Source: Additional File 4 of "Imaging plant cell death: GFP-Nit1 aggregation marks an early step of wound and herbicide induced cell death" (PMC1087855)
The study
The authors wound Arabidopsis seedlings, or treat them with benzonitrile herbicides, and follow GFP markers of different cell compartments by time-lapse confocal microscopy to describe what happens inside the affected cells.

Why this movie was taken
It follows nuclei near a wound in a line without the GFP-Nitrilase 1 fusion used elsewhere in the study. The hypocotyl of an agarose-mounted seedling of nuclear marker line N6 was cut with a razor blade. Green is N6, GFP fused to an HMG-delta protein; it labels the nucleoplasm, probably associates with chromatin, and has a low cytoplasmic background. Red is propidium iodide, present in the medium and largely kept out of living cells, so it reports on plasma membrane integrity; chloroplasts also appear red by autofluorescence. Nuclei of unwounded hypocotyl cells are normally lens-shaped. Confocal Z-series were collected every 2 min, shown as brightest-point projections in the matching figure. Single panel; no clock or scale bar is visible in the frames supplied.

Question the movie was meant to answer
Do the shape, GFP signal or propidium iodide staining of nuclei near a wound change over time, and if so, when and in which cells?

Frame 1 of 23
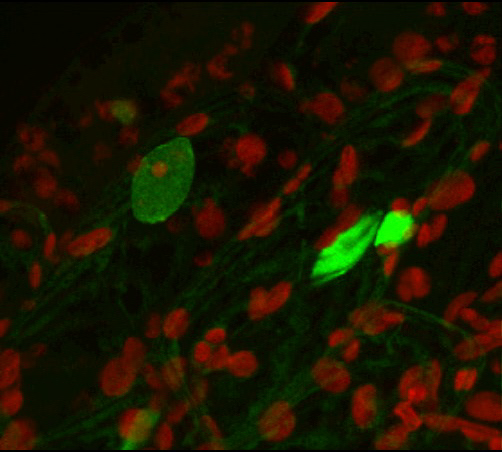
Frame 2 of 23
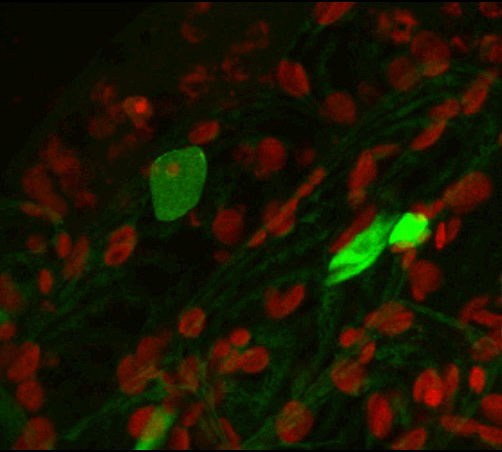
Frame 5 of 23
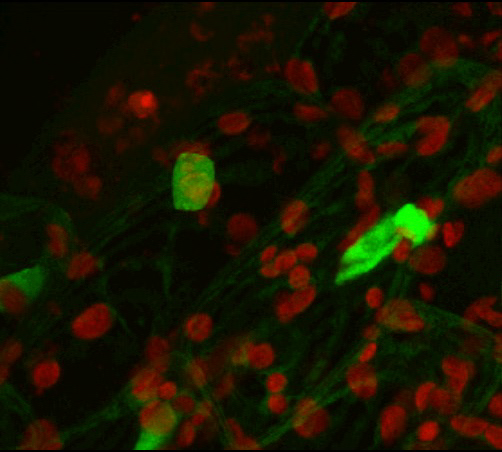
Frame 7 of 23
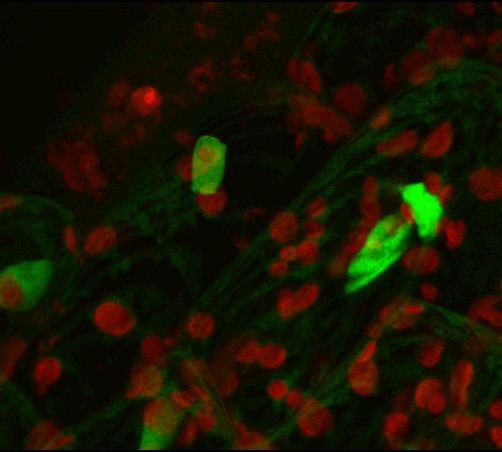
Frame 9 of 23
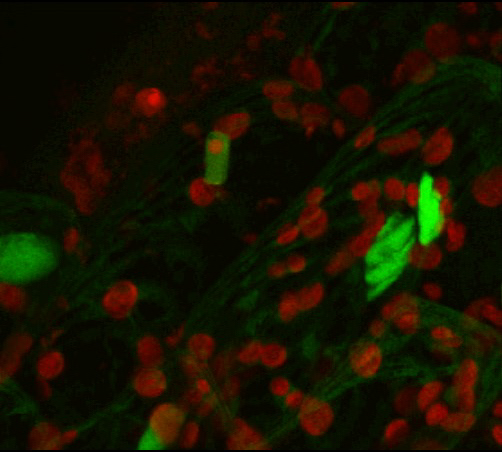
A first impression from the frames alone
Nucleus contracts strongly and squares off before losing GFP or staining strongly. Seen: a broad oval shrinks to a narrow, nearly rectangular body with less than a third of its first projected area. Its GFP first brightens, then its outline stays nearly fixed through death. Inference: early brightening with shrinkage fits real volume loss and packing of the reporter. The flat ends suggest confinement by strands or by a taut envelope. Lasting contraction occurs only in the nucleus that later dies, so it may predict commitment to death, unlike the reversible reshaping of survivors.

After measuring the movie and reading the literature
Dying nucleus shrinks, squares off, then leaks
In one plant cell next to a cut, the nucleus shrinks within about 16 minutes from a broad oval to a narrow flat-ended bar, grows brighter at first, then loses its label and only much later lets in a dye that marks death; the paper already describes this contraction in the same cell and shows, in other cells, a possible cause of the square shape.

Three tests this claim needs cannot be run on these files: an envelope marker in this cell, true volume, and a sample of dying cells. Everything below about the main movie rests on 1 of 1 dying nucleus, against 2 survivors in full view.

Seen: the nucleus beside the cut shrinks in projection from 4087 to 1107 px over frames 1-9, to 27%. It becomes flat-ended, filling 0.73 and then about 0.83 of its bounding rectangle. Mean GFP rises from 73 to 114 without saturation, then falls to 50 by frame 10. Red rises sharply only at frames 19-20, some 20 min later. The nucleolus, as I take the red spot to be, changes little in size, so this is no change of scale. The square is modest and not lasting: fill returns to 0.79-0.81 after frame 9, and area rebounds 16% as the nucleus tilts.

The timing needs correcting. Over frames 1-5 both axes shrink and summed GFP drops 8%, fitting a retained, concentrated reporter. Over frames 5-9 length is held near 60 px, width falls from 42 to 25 px, and summed GFP falls to about a third. Loss overlaps narrowing. Rotation cannot explain the first phase but may add to the second.

The cause of the square shape is inferred. In the paper's Figure 4 one ER-marked nucleus becomes a wedge between two lobes of a separating envelope, and in S5 one nucleus has a flat face against a lobe. Against this, dark flanks here are mainly on one side and gone by frame 10, squaring is complete by frame 3, and the lobed nucleus of Figure 3B stays oval. I put envelope lobes at about 60%. Strands have no support but are not tested.

Contraction as a predictor of death is not established. One survivor loses up to 23% of area, partly by dimming; the other shows no trend. In the herbicide movie aspect ratio holds within 0.1 in 14 of 16 nuclei as GFP fades, though they lose about 18-50% of area, partly from saturation, and I did not follow each to dye entry.

Figure 3A shows this same nucleus and its legend gives contraction, GFP loss and late dye entry; the text explains contraction by envelope separation. The nearest paper is thus the source itself. What remains is measurement: early brightening and a two-phase axis change in one cell. The swelling in the legend is not visible in the movie. Related papers opened concern other triggers or organisms. Interest is low.

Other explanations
1. Rotation of a flat nucleus to edge-on. Seen: in f1-5 both axes fall while brightness rises, which rotation alone does not predict (10%). In f5-8 length is fixed and mean brightness flat (113, 114, 108, 107) with area down 37%; rotation or shrinkage with leak both fit (about 30% for a contribution). The 16% area rebound with the tilt at f10 speaks for some reorientation. Untested: needs Z-stacks.
2. Zoom, focus or stage artefact: rejected by nucleolus and neighbour sizes.
3. Bleaching as the cause of GFP loss: minor; mean halves in f8-10 while the two survivors change little over f8-11. GFP destruction or pH quenching remain possible beside leak, as the paper itself says.
4. Strands or actin holding the ends: about 10%; no strand consistently ends at the flat faces, but N6 does not label actin, so this is untested.
5. Contraction as a general predictor of death: not supported. In S6, aspect ratio changes by 0.1 or less in 14 of 16 nuclei over the readable track. Against my contrast: these nuclei do lose roughly 18-50% of area before GFP fades, partly from opening saturation, and I did not follow each one to PI staining. The paper states that shape stayed constant.

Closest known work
Nearest: PMC1087855 (opened), the source. Same cell, same contraction, GFP loss and late PI; a wedge-shaped contracting nucleus in Fig 4. What is left as new is only measurement: early brightening with nearly kept summed signal, and a change from two-axis to one-axis shrinkage, in one nucleus.
PMC10980337 (opened in passages): commentary on developmental death in Arabidopsis lateral root cap; envelope and ER leak before PI entry. Same order, different trigger; no squaring in the passages read.
PMC10264389 (opened in passages): mammalian ER stress, outer nuclear membrane swells off the inner. Same kind of separation, different organism and reversible.
PMC8117276 (opened in passages): tobacco BY-2 heat death, protoplast shrinkage goes with membrane permeabilisation; differs, as here the nucleus shrinks long before dye entry.
PMC3266644 (not opened, abstract seen): root-hair death assay.

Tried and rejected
Zoom or scale artefact and saturation in this nucleus: rejected. Looking for lobes as dark flanks in N6: not separable from vacuole, mainly one-sided and gone by f10, so it counts mildly against. Nucleolus fits at f4-5 and f15-20 are unreliable (chloroplast overlap or PI), f6-7 were skipped. The small yellow-green body nearer the wound in frame 1 may be another dying nucleus, but my window missed its centre, so it is not counted. S5 core size was judged by eye, not measured. S6 opening frames are saturated.

